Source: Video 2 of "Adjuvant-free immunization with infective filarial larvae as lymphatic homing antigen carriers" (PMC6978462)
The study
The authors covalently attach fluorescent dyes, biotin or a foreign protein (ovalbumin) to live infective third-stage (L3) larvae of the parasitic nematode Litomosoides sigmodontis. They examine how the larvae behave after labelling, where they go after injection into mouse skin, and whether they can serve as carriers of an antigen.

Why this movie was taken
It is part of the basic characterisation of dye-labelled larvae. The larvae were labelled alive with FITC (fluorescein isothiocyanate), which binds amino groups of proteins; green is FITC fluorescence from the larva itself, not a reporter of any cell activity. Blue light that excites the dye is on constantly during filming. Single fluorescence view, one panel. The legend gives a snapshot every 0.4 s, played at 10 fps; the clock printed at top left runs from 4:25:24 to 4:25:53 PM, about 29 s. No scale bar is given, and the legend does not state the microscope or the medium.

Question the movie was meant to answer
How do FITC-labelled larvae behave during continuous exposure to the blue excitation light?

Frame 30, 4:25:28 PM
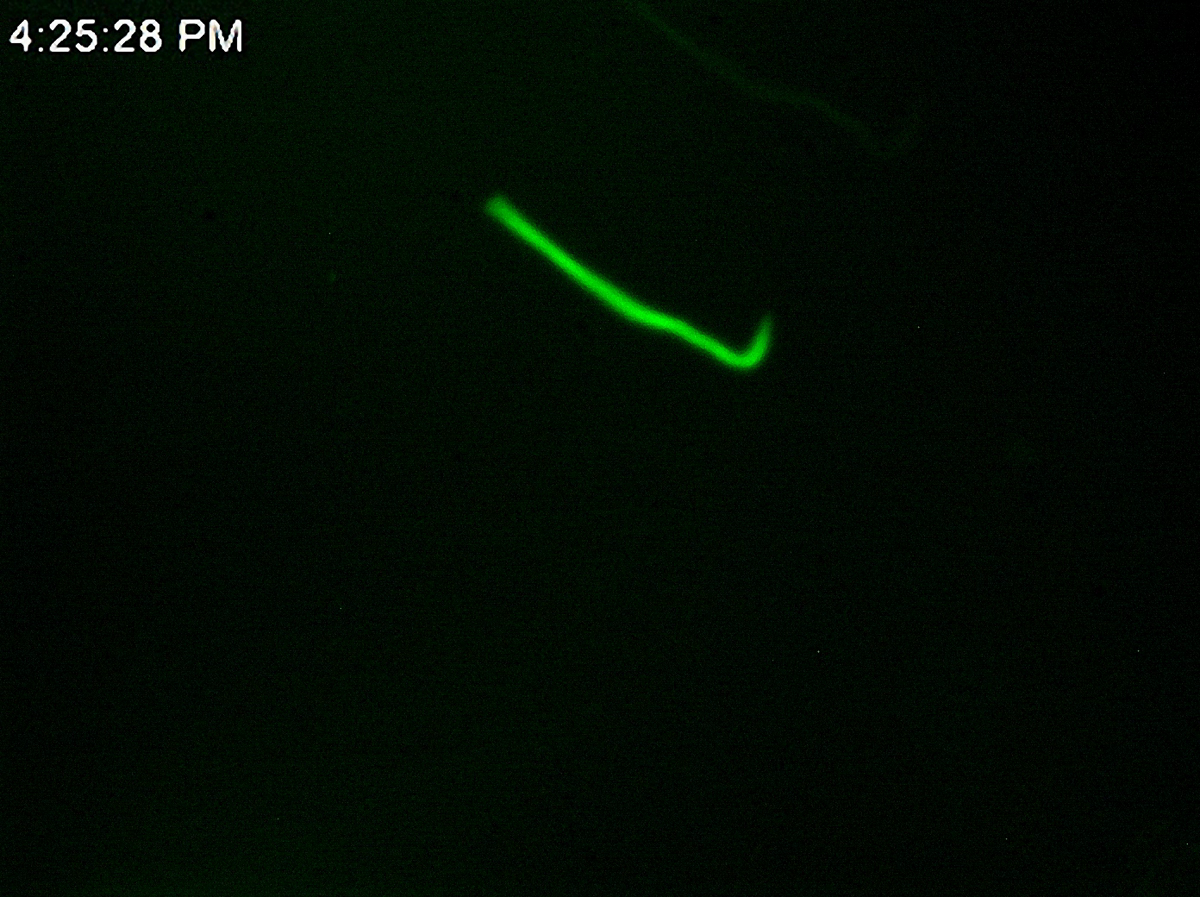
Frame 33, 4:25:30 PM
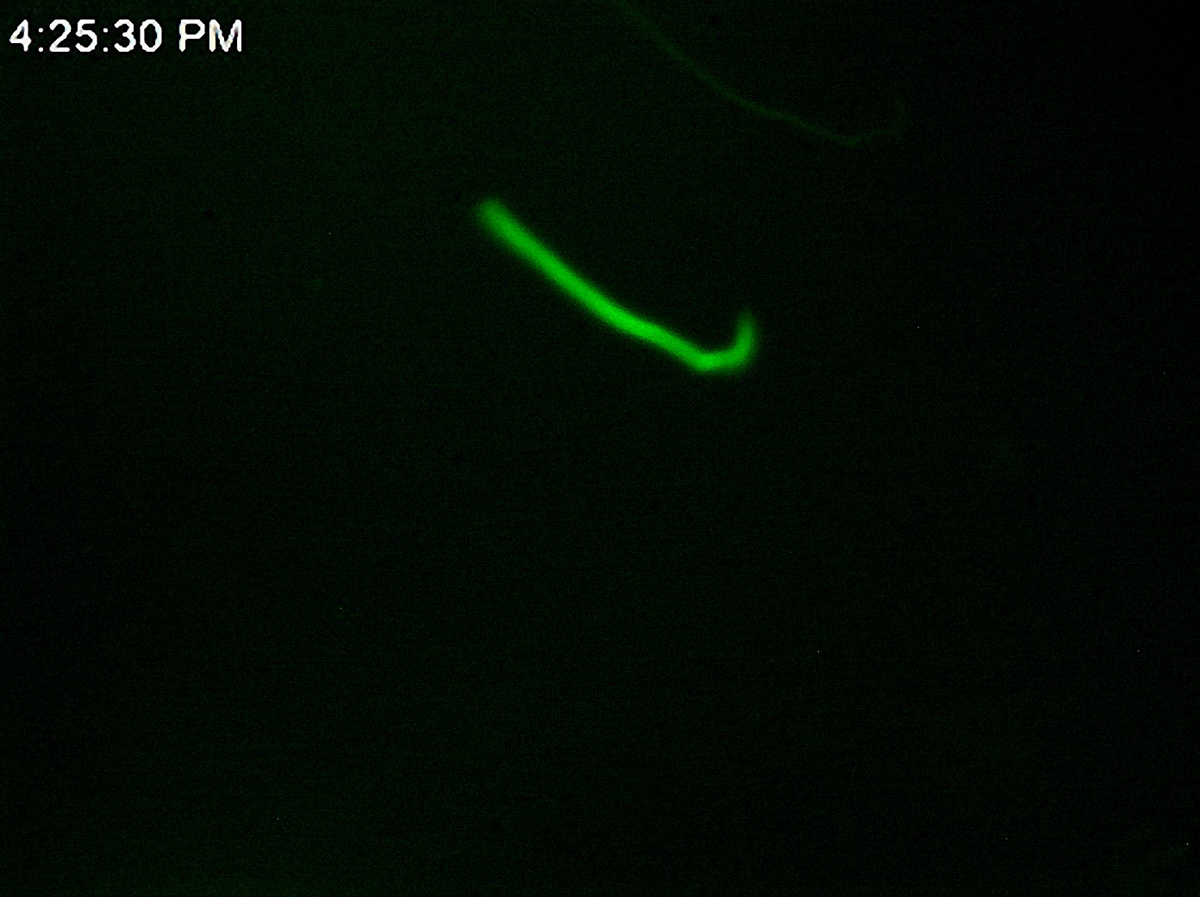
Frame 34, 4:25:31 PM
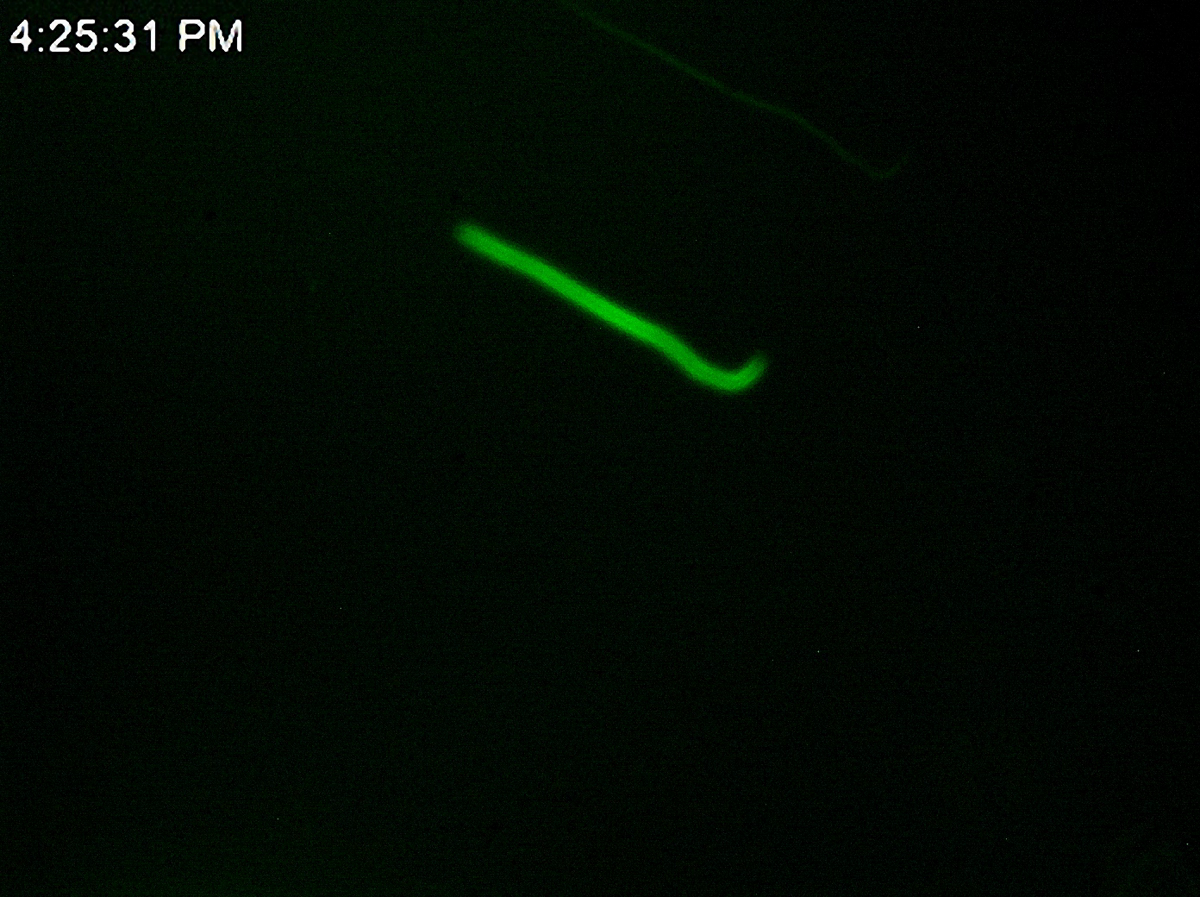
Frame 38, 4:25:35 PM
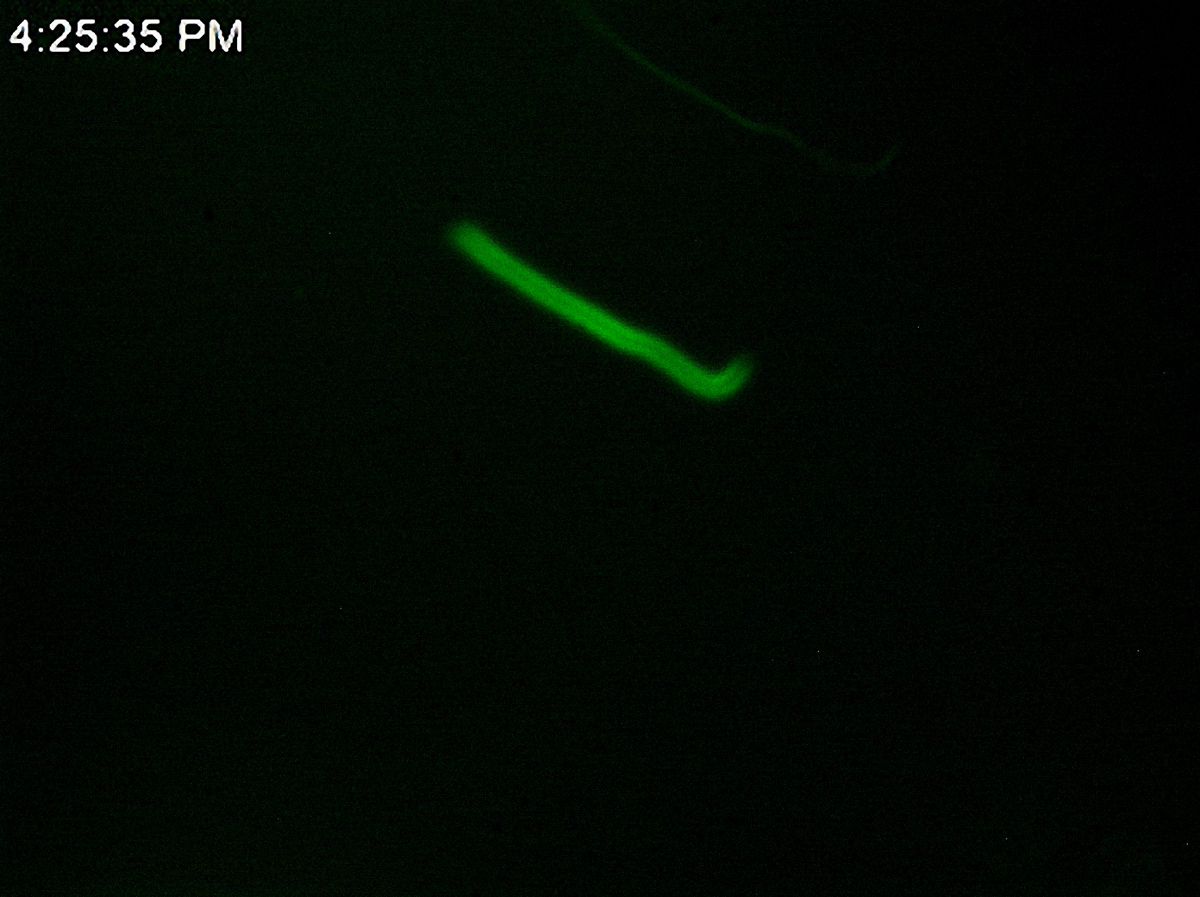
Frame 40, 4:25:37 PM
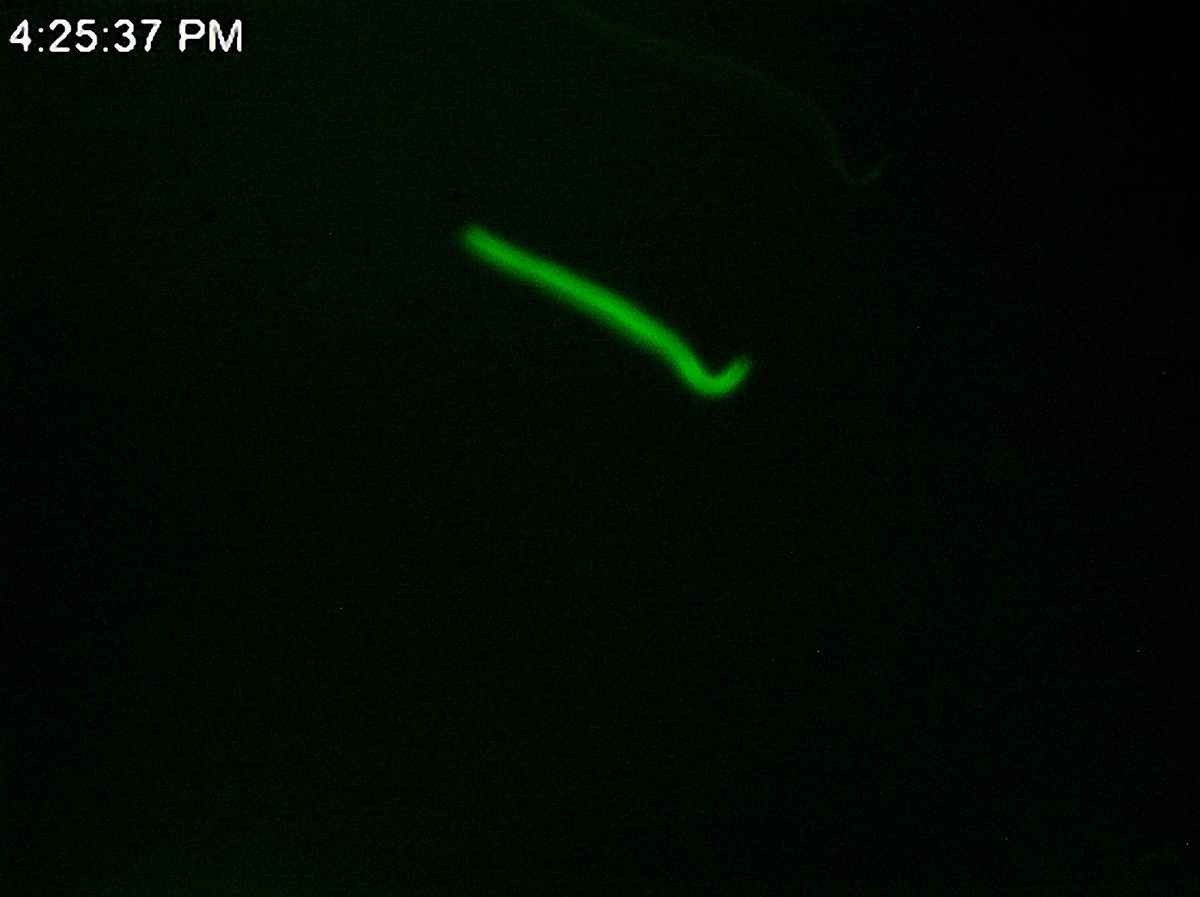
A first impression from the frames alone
A small counter-bend keeps returning at nearly the same place on the body. Seen: a short, sharp kink, sometimes locally brighter, lies at about the same fraction of the body in frames 30, 33, 36-38 and 45-54. A small bend remains near there in frames 56-58, although the hook, trunk arc and free end all change. It shifts toward the hook in frames 40-41 and flattens in frames 42-43, then returns. Established: a travelling undulation would move curvature along the body rather than keep returning it to one place. Inference: this may be a mechanical or neural boundary, such as a change in stiffness at an internal organ junction, a boundary between motor units, or a focal cuticle or muscle injury. The notes treat these kinks as separate events; the recurrence is what is new.

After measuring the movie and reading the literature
Light-exposed larva keeps one bend in place
In one dye-labelled worm larva under blue light, a small bend about two-thirds of the way along the body stayed at the same body position for 11 consecutive frames (about 9 seconds); why it stayed there was not tested.

A moving nematode normally passes bends along its body; L. sigmodontis larvae in tissue do so (PMC1177976). The first reader saw a small bend in this light-exposed larva that kept returning to one place. The cause could not be tested: there is one larva, no unlabelled or unlit control, no view of internal organs and no measure of muscle activity.

The observation holds in part. In 11 of 11 frames 45-55, about 9 s, the bend sits at 0.652 of body length from the free end (SD 0.004). Its profile repeats between frames (r = 0.68) while the trunk does not (r = 0.05). The kink moves 29 px in the image with the larva in frames 45-54, so it is not a flaw in the optics. The same tracing does show a travelling bend in frames 26-30.

Recurrence over the longer run is weaker. In frames 30-41 the position scatters (0.663, SD 0.052). The claimed kinks in frames 33 and 36-38 are marginal in a defocused body, frames 42-43 are flat, and in frames 56-58 the bend lies at 0.62 among new bends.

A faint copy of the larva at top right, probably a reflection, gives a second view. It copies the poses and is brightest when the main image blurs (r = 0.78), but the width test was weak (r = -0.31) and the copy is magnified. After correction it shows a hump near 0.69, above the fit error in 8 of 15 traced frames. The search covered only 0.50-0.84 of the body. The hump is absent in frame 33, almost absent in 36, part of a broad arch in 40-41, and about 0.05 body length from the main-view kink in 45-48. It shows that the bend region can be out of plane; it does not prove one unbroken bend. Its traces broke at 42-43.

The plainest reading is a held posture in an animal losing coordinated movement (inference, about 55%). Static bends are known in sleeping C. elegans (PMC4099128), and spastic paralysis in filariae (PMC9021882). A hinge is not excluded, but the same stretch bends smoothly the other way in frames 26-28. Four other movies could not test it; by eye, bends in Video 7 occur at many places.

The source paper says only that such larvae die quickly, and Figure 1 shows no such bend. What is left as new is a small posture detail in one larva.

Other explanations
1. Fixed anatomical or mechanical hinge (oesophagus-intestine junction, motor-unit boundary). About 15%.
For: the narrow position in frames 45-55, and a fall in summed brightness near s = 0.65 in unsaturated frames 33-41.
Against: frames 26-28 bend smoothly the other way across s 0.58-0.8; the bend is at 0.62 in frames 56-58; head and tail are not identified; no repeat in other larvae. A related filarial L3 has its oesophagus at 20-31% of body length (PMC3718534), near but not at the 35% needed if the hook is the head; the L. sigmodontis value was not found.

2. Local cuticle or muscle injury, perhaps where the U-bend of frames 26-28 was. About 15%.
For: overlapping place.
Against: no bleb, leak or lasting bright spot; the bright patch at 0.62-0.66 in frames 44-49 is brief and may be foreshortening.

3. Mainly projection or focus, with two or more unrelated bends falling at similar places. About 15%.
For: the reflection shows an out-of-plane part; frames 33-41 are defocused; position scatter there is SD 0.052; the kink and hump differ by about 0.05.
Against: body-fixed for 11 frames in focus while the image position moves.

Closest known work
Nearest opened: PMC4099128 (passages): C. elegans in lethargus hold static body bends, actively maintained. Same: a persistent bend that does not travel. Differs: healthy developmental state, other species, no dye or light. Left as new: only a description of one such bend, at one place, in one FITC-labelled filarial larva.

PMC6978462 (source, opened): same movie, reports death only.

PMC1177976 (opened): L. sigmodontis L3 filmed; S-curves travel in tissue, movement is rapid and poorly coordinated outside it. No fixed bend described in what was read.

PMC9021882 (passages): DEC causes spastic paralysis by muscle contraction in Brugia malayi; drug, no fixed site mentioned in the passages.

PMC3718534 (passages): oesophagus/body ratio 20.4-30.5% in Cercopithifilaria L3; anatomical guide only.

No paper found on fixed kinks in light-damaged filarial larvae; the search covers titles and abstracts only.

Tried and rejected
Fixed optical flaw: rejected for frames 45-54, since the kink moves 29 px in the image with the body. Second larva instead of reflection: judged unlikely from copied poses and opposite brightness, though the width test was weak (r = -0.31). Constant-direction parallax from the ghost: replaced by an affine fit because the ghost is magnified. Automatic ghost curvature landmarks: spread of 25-119 px from the hook vertex and wrong in several frames, so not used. Frames 1-25: looked at, not traced, because the hooked half is often looped or blurred.

